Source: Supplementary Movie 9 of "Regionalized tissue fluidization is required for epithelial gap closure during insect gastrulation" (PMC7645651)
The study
The authors film early embryos of the red flour beetle, Tribolium castaneum, to learn how the serosa, a non-dividing extraembryonic epithelial sheet, normally spreads over the egg surface. They use live imaging, cell segmentation, laser cuts and gene knock-down.

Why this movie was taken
It shows a knock-down embryo for comparison with wild type. Tc-zen1 encodes a transcription factor known from earlier work to act early in specifying serosal cell fate. It was knocked down by parental RNAi: double-stranded RNA was injected into female pupae and their eggs were filmed. The embryo carries LifeAct-eGFP, which labels filamentous actin, including at cell cortices (shown in grey). Single panel, confocal maximum intensity projections, lateral view, anterior left, ventral down. The printed clock is hh:mm, from 00:00 to 11:30, with frames about 5 min apart; the paper sets time zero at the last (12th) round of synchronous nuclear divisions. Scale bar 50 µm.

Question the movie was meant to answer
How do cells, tissues and actin at the embryo surface behave over time when Tc-zen1 is knocked down?

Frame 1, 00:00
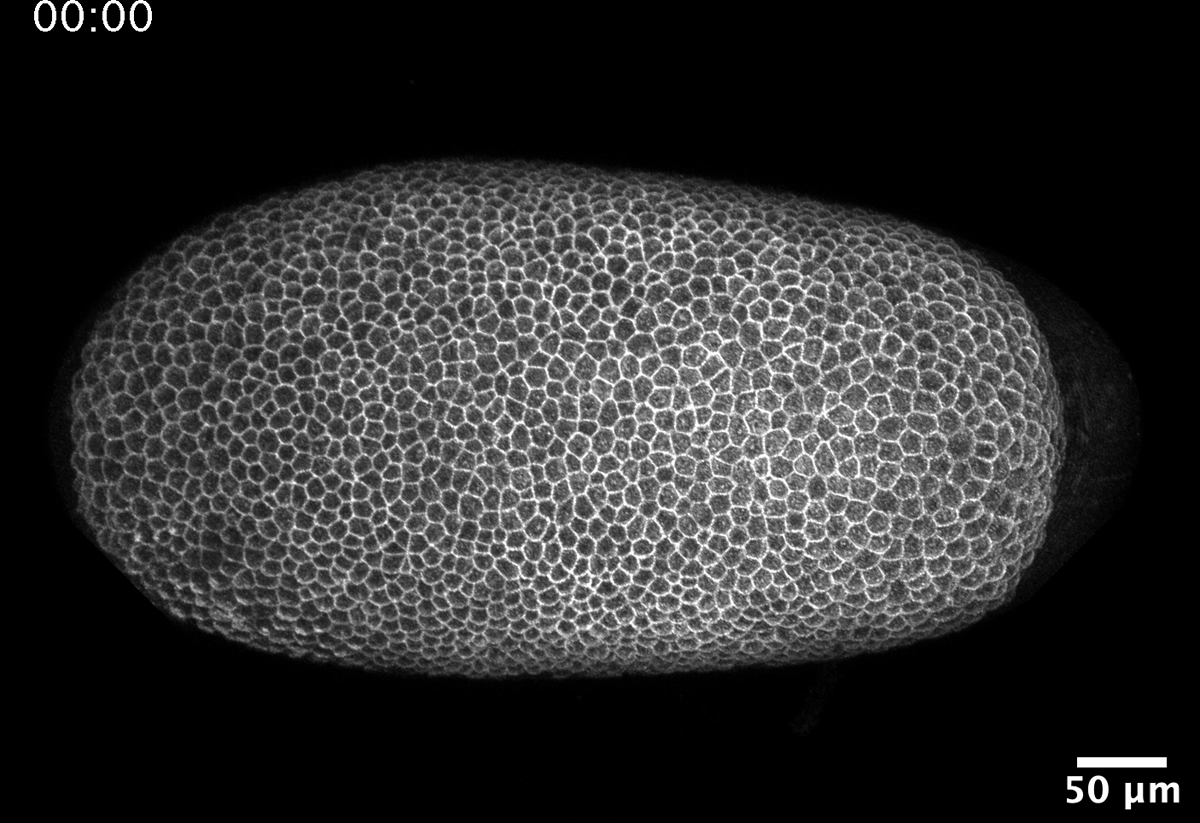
The egg surface is a single epithelial layer, the blastoderm, wrapped around yolk. LifeAct-eGFP marks the actin-rich cortex that separates each nucleus's territory from its neighbours. In wild-type Tribolium, this sheet soon splits into two fates. Anterior-dorsal cells become serosa: they leave the division cycle, flatten and widen. The remaining cells keep dividing and condense into the germ rudiment, which forms the embryo and amnion. The serosa then spreads over the posterior pole and closes ventrally, enclosing the embryo, with an actin-rich cable at its margin. Tc-Zen1 acts early in setting serosal fate, so this knock-down asks what the surface does when that fate is reduced or missing, and whether condensation and folding can proceed without a spreading serosa.

At time zero, around the last synchronous division, the blastoderm is still one fairly uniform field. Small polygonal units with continuous cortical actin cover the egg from pole to pole, with modest size variation and no sharp anterior-posterior boundary, cable or fold. These outlines probably belong to units still open to the yolk basally, though a surface projection cannot show this. Uniformity is expected this early in wild type too, so it does not yet reveal a knock-down effect. The test is whether an anterior-dorsal population of wide, flat cells appears.

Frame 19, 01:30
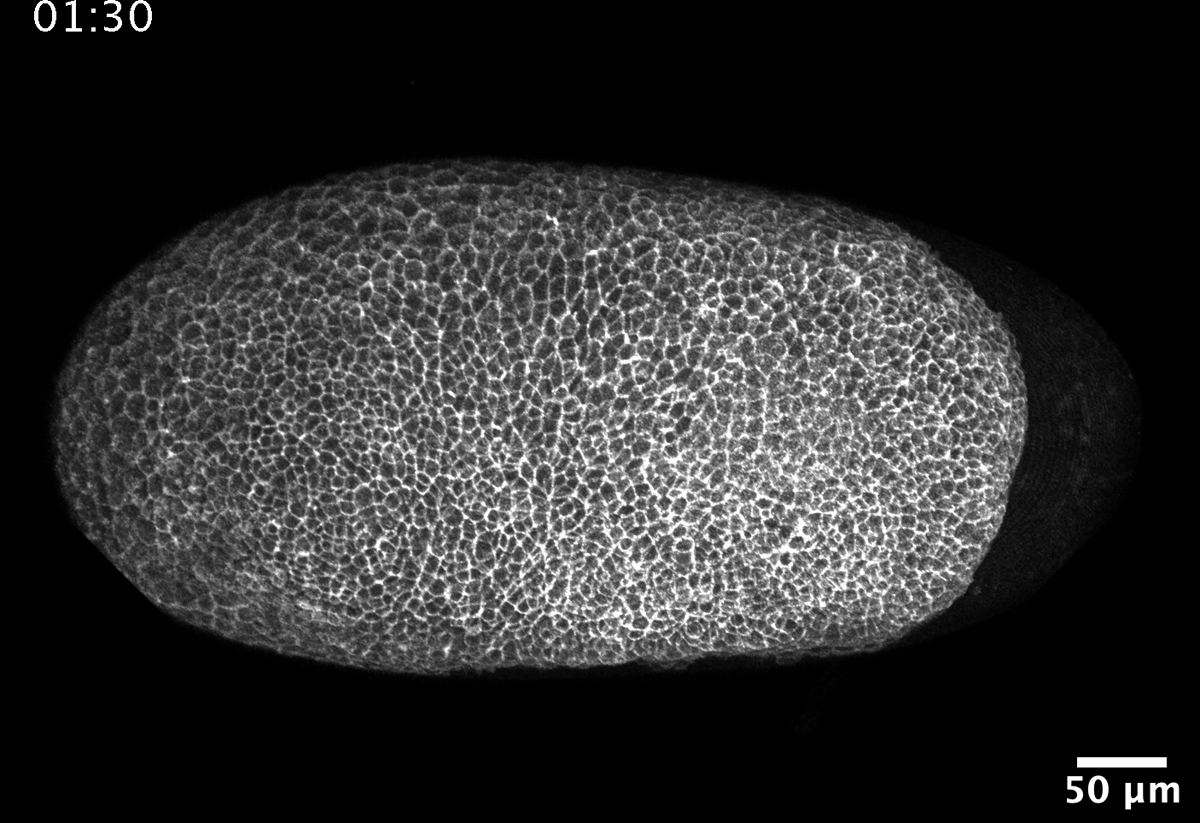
The blastoderm has left synchronous cycling and is dividing in a patchy way, with almost the whole visible surface taking part. Around 00:30 small, newly paired profiles appear in the posterior half. Over the next 30 to 45 minutes most of the lateral surface becomes a finer mosaic: typical cell area falls by about half from the anterior flank to the posterior, including anterior cells that in wild type would largely stop dividing as serosa. Their continued division fits a loss of serosal fate. Only a cap at the anterior pole keeps its original cell number and size, about 110 µm² per cell. A small, non-dividing anterior patch is also known from strong Tc-zen1 knock-downs, where it later becomes amnion (PMC11274815), so it need not mean residual serosa.

Ventral and posterior cells are now smallest and most crowded, while some mid-dorsal cells are stretched dorsoventrally, suggesting that tissue is being pulled or is moving ventrally as the germ rudiment begins to condense. No sheet of broad, flat cells or actin cable is evident.

The posterior tissue has drawn back about 20 µm from the eggshell, partly because the whole embryo shifted anteriorly by some 6 µm, so this need not be active contraction.

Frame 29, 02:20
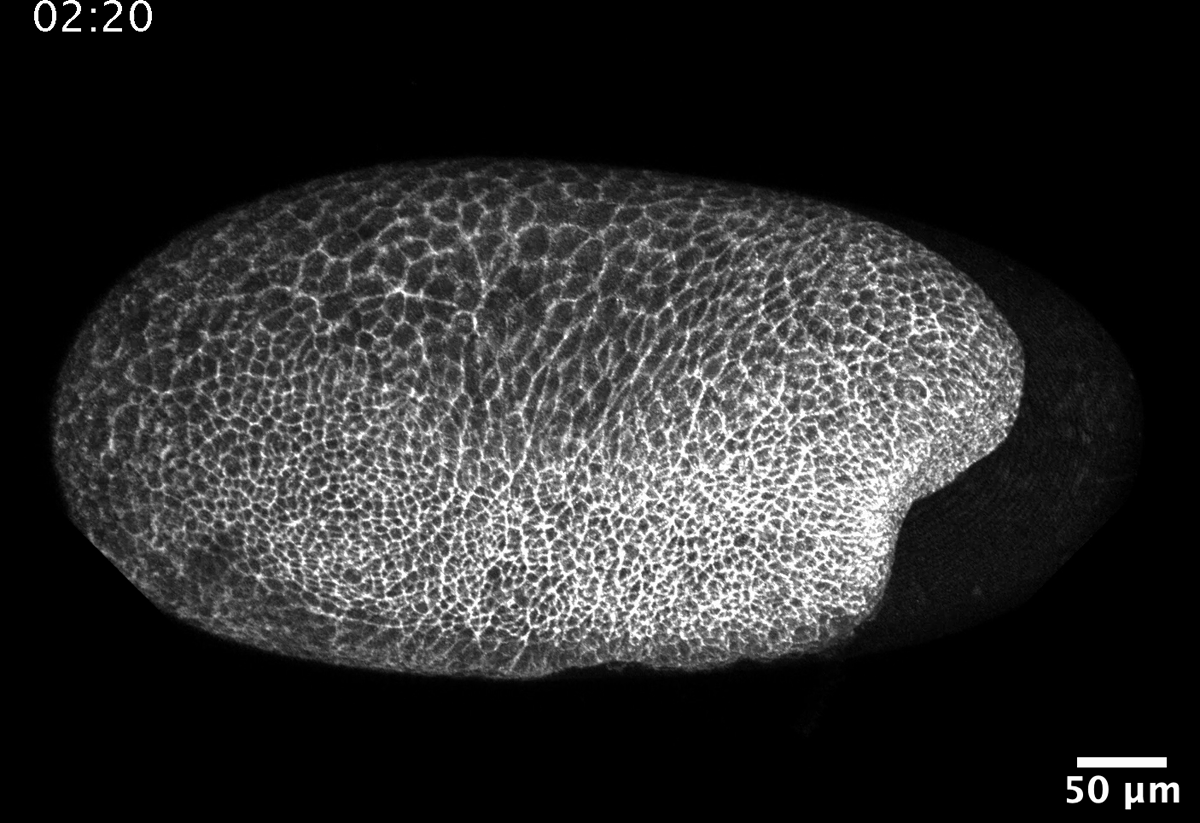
The embryo is now condensing and beginning to fold at its posterior end, so both processes start without an evident serosal sheet. Ventral and lateral cells pack into a denser, actin-rich field, the presumptive germ rudiment. Dorsal cells widen, and those along the flank stretch into long profiles running obliquely toward the ventral side. They probably flatten passively as the condensing tissue pulls on them, though active cell shape change could contribute.

A shallow posterior indentation appears around 01:40 and deepens fastest after 02:05. The posterior-ventral tissue withdraws by roughly 50 µm while the dorsal lip stays put, so this is local deformation, unlike the earlier whole-embryo shift. The site fits the primitive pit and the start of the posterior amniotic fold. The strong LifeAct signal there may reflect apical constriction, but crowded, steeply tilted cells would also look brighter in projection.

The broad dorsal cells grade into their neighbours without a cable, favouring presumptive amnion over residual serosa.

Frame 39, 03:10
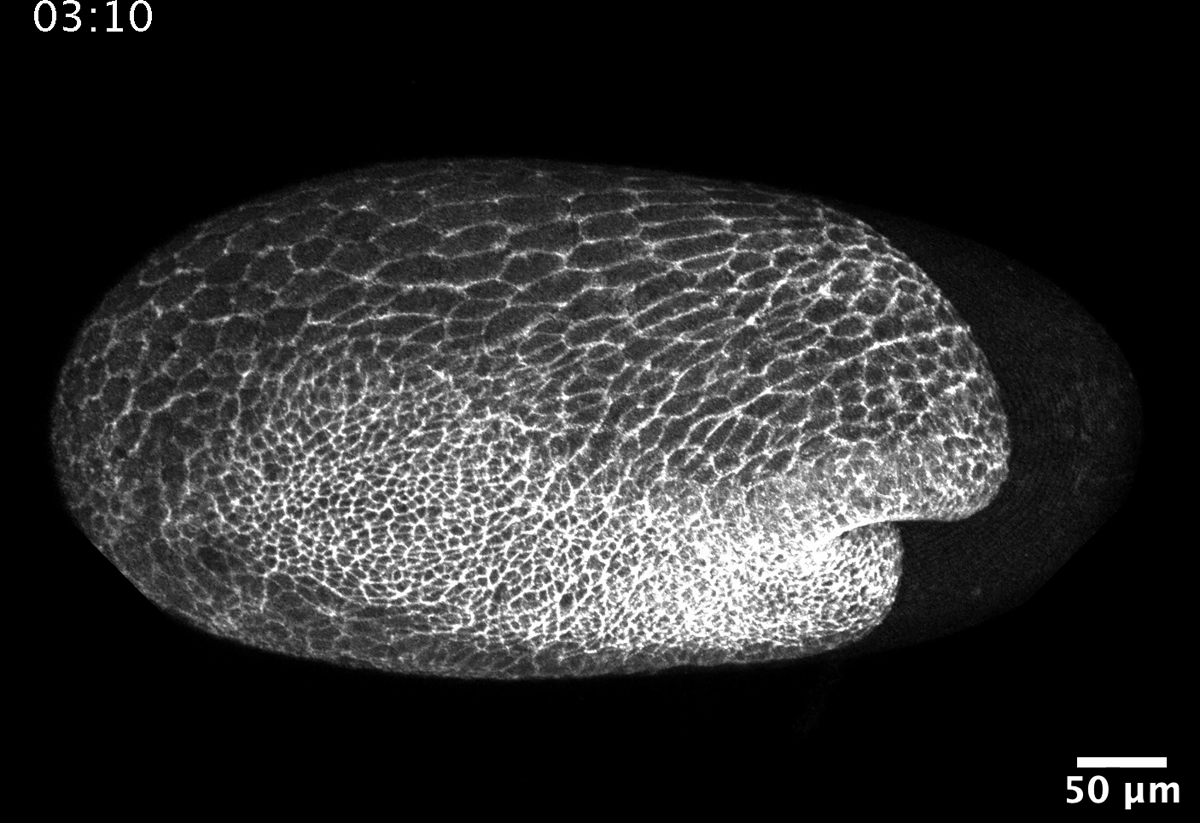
The posterior amniotic fold is now forming in earnest, turning the shallow pit into a deep cleft without an evident spreading serosa. The floor of the cleft advances about 40 µm anteriorly. Meanwhile the dorsal lip, which earlier stayed put, curls ventrally over it, and the posterior germ rudiment rounds into a lobe beneath. Small cells that covered the dorsal lip give way to larger ones, probably because some roll inward while others flatten.

Dorsal cells keep enlarging, and mid-dorsal cells turn from short or oblique profiles to ones elongated along the anterior-posterior axis. This suggests that the folding posterior now pulls the dorsal sheet toward the pole, though active flattening remains possible. The germ rudiment narrows into a crowded ventral-lateral field with a clearer, rounded anterior-dorsal edge, perhaps the future head region.

Wide cells alone cannot exclude serosa, but no continuous actin cable marks a margin, so presumptive amnion still fits best.

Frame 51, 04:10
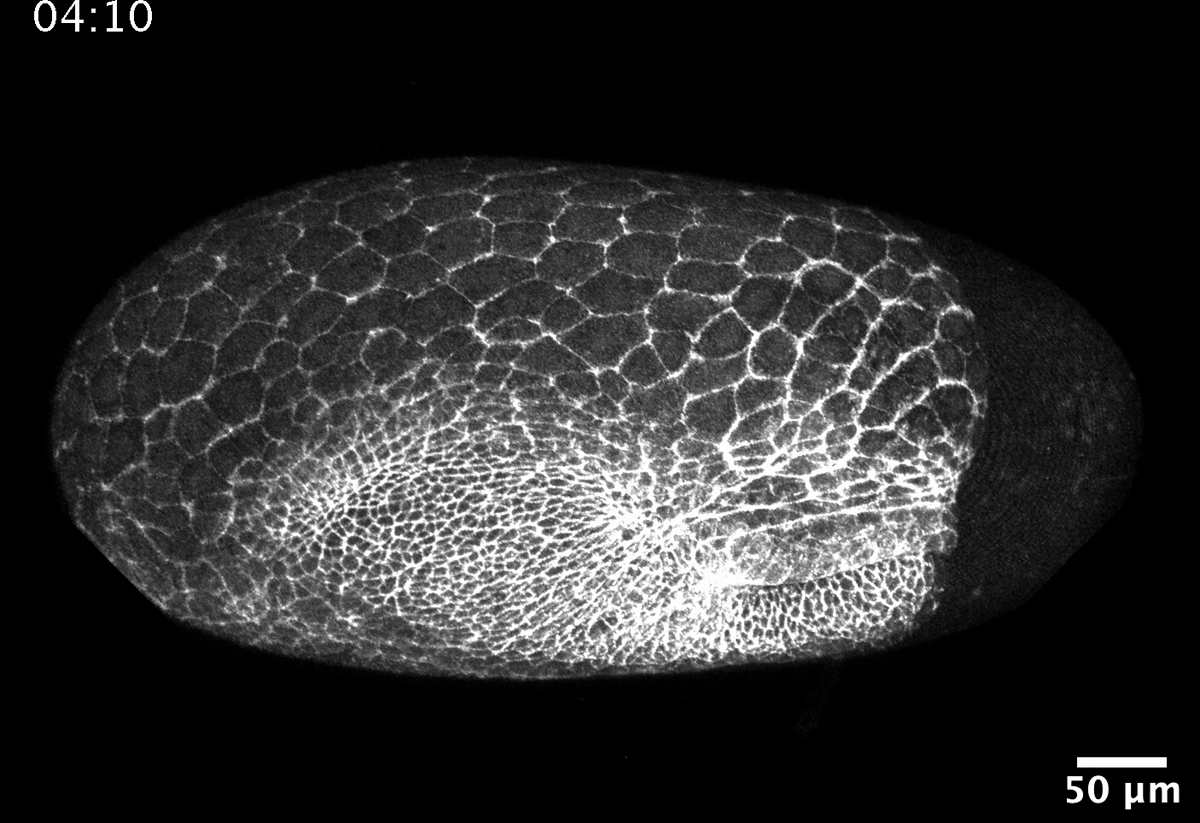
The posterior fold is closing on itself: the open cleft narrows to a slit whose inner end reaches about 60 µm farther anteriorly. The germ-rudiment lobe extends posteriorly about 20 µm, mostly before 03:30, while the overlying lip draws back steadily by about as much or more. The hazy band along the lip is probably rolled tissue seen through overlapping layers.

The dorsal sheet keeps thinning and spreading. Its cells enlarge severalfold near the posterior and lose their anterior-posterior stretch, becoming broad polygons, so the pull inferred earlier was transient or is now balanced by expansion in both directions. Small flank cells beside the fold instead become drawn out in parallel rows with strong junctional actin, suggesting tension along the fold. This is still not one continuous cable around the rudiment.

The rudiment condenses into a sharper oval. Its posterior cells converge on two actin-rich foci at and just dorsal to the slit's inner end, probably sites of infolding or constriction.

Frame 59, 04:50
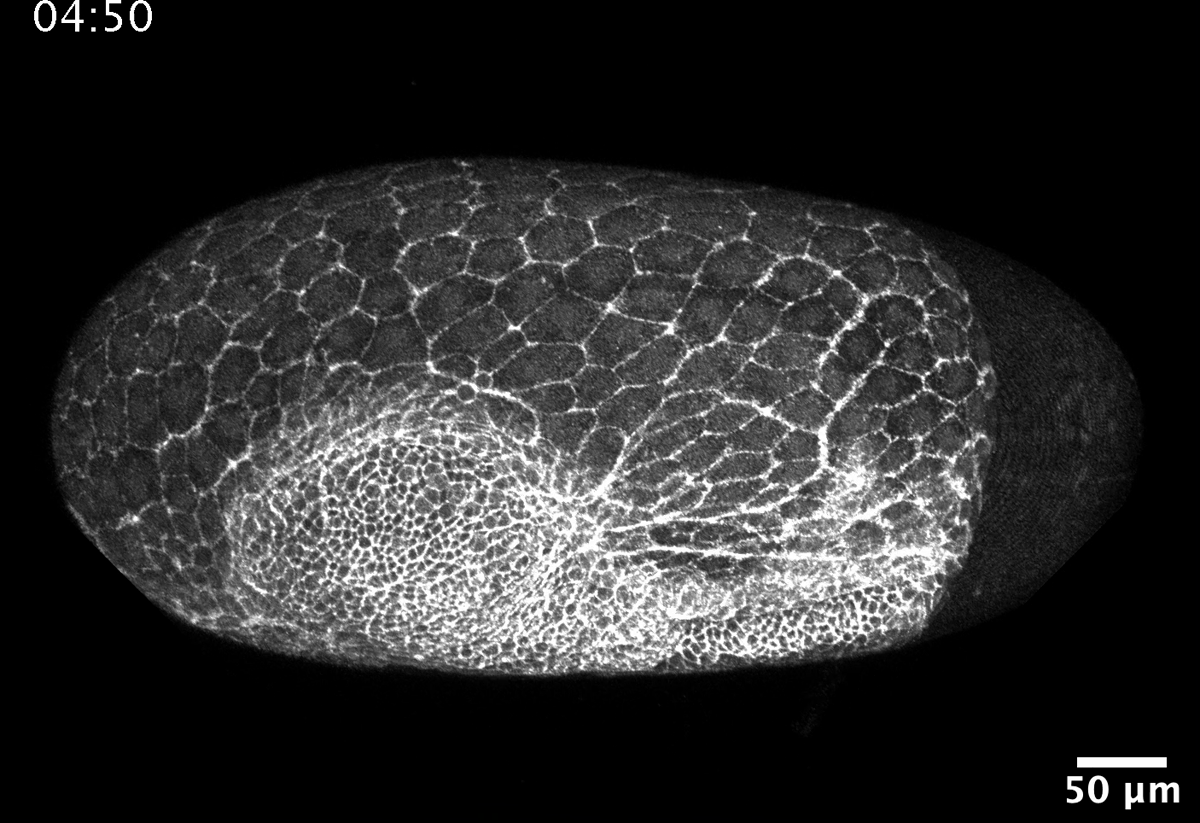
The posterior amniotic fold now lies flat on the rudiment, while the exposed rudiment rounds up. The dark slit closes by about 04:30 and its ventral focus fades, but the fold does not fuse with the surface. A sharp rim persists between hazy, overlapping tissue and the crisp small cells still exposed ventral to it, and this rim moves about 15–20 µm ventrally. The fold is therefore still spreading over the posterior rudiment as the latter tucks inward. The convergence point on the flank shifts roughly 25 µm anteriorly.

Rudiment cells lose their stretch toward the foci and become compact polygons, so strain there is probably relaxing. Anteriorly and dorsally the rudiment gains a sharp rim, lined dorsally by cells stretched along it, perhaps tilted or starting to fold. No sheet advances over the head region.

Beside the fold, the narrow flank rows widen into a fan of larger cells, probably presumptive amnion flattening, although unrolling tissue could contribute. Neighbouring junctions align into a strong, actin-rich line about 90 µm long near the posterior, and a shorter one appears at the dorsal rim. These suggest local tension, but they do not join into a cable encircling the rudiment.

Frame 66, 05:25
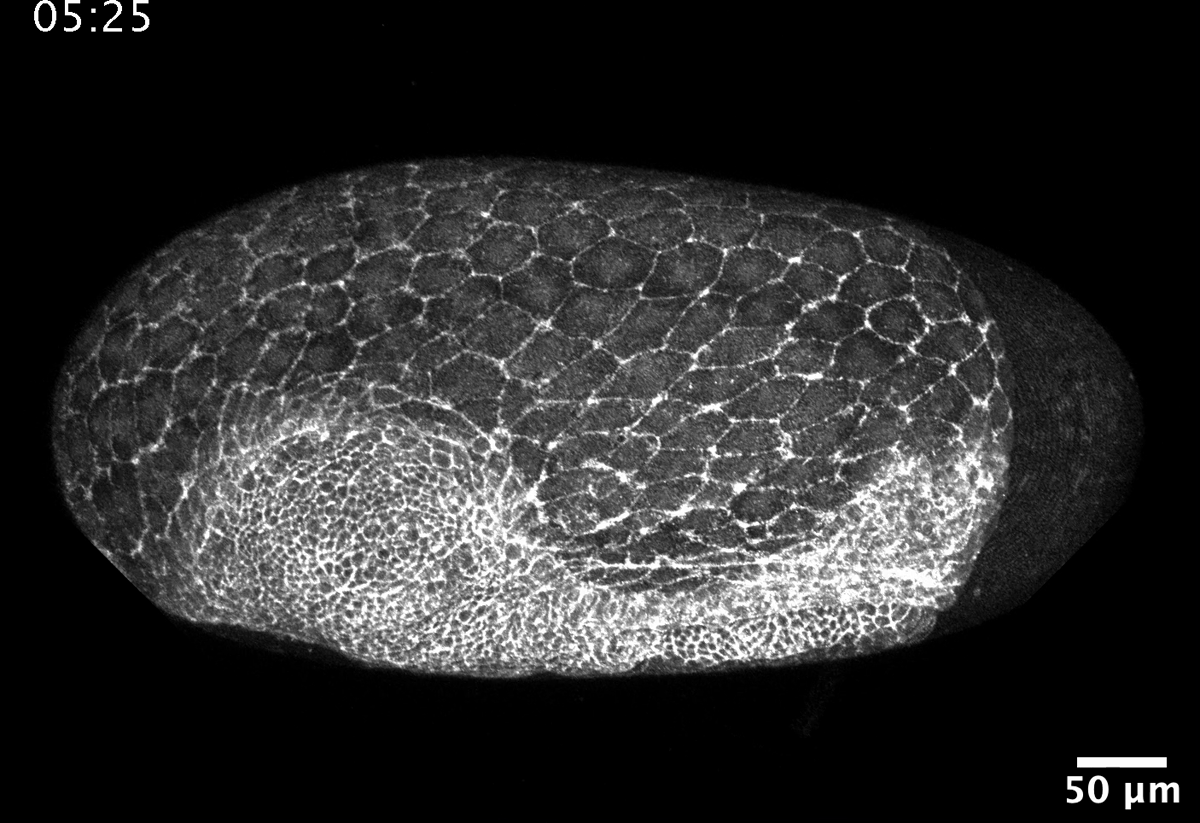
The surface relaxes beside the posterior amniotic fold, while tissue under and around it continues to rearrange. The flank fan loses its tight focus: its anterior end shifts about 30 µm anteriorly and its cells broaden, leaving only a few narrow, anterior-posterior rows against the dense ventral tissue. The long posterior actin line breaks up between 05:00 and 05:20, and the dorsal-rim line fades. Much of the remaining strong LifeAct sits in short segments and vertices, so these lines were transient, probably local tension sites rather than precursors of a closure cable.

A dense, hazy field expands dorsally near the posterior. Outlines of broad cells can be followed across it as it first appears, which favours germ-rudiment tissue advancing beneath the presumptive amnion. Ventrally, crisp small cells still lie exposed beside the fold's rim almost to the posterior end. The posterior surface also moves back about 10–15 µm toward the pole, partly reversing its withdrawal.

The head region's small cells remain exposed and its oval outline loosens. Its anterior-ventral edge develops a shallow concavity, perhaps from continued bending. Still no sheet advances over it, consistent with missing serosal spreading.

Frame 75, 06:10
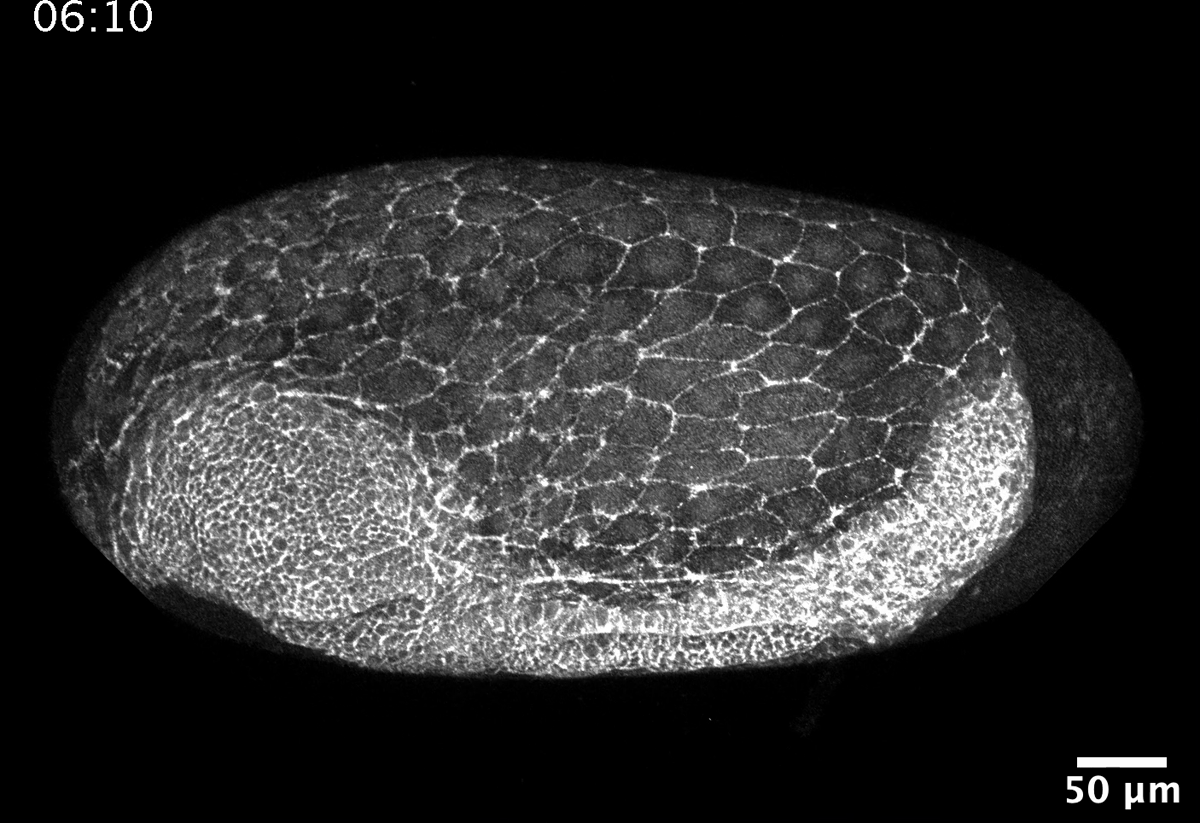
The germ rudiment is now elongating into a germband. Its head lobe moves steadily about 40 µm toward the anterior pole, while dense posterior tissue advances dorsally about 30 µm around the posterior end. Because the two ends separate, this is not a shift of the whole embryo. Convergent extension probably drives it, as cell intercalation does in other Tribolium germband work (PMC6047830), but intercalation cannot be followed here.

The posterior amniotic fold now sweeps forward ventrally. Its rim leaves the posterior end and advances about 35–40 µm anteriorly along the ventral side, so hazy, layered tissue replaces the crisp small cells behind it. A fold of this kind, made of amnion, is known to cover the abdomen and thorax after Tc-zen1 knock-down (PMC11274815). Covering from behind therefore proceeds without an evident serosa.

The posterior field becomes a compact band with a crisp dorsal edge. Neighbouring broad cells enlarge along the flank and their heavy junctional LifeAct thins, fitting flattening and relaxing tension.

The head lobe regains a sharp, rounded outline, with narrow cells stretched around its dorsal and anterior rim and a deepening ventral crease behind it. Its small cells remain exposed: no sheet or encircling cable is evident there.

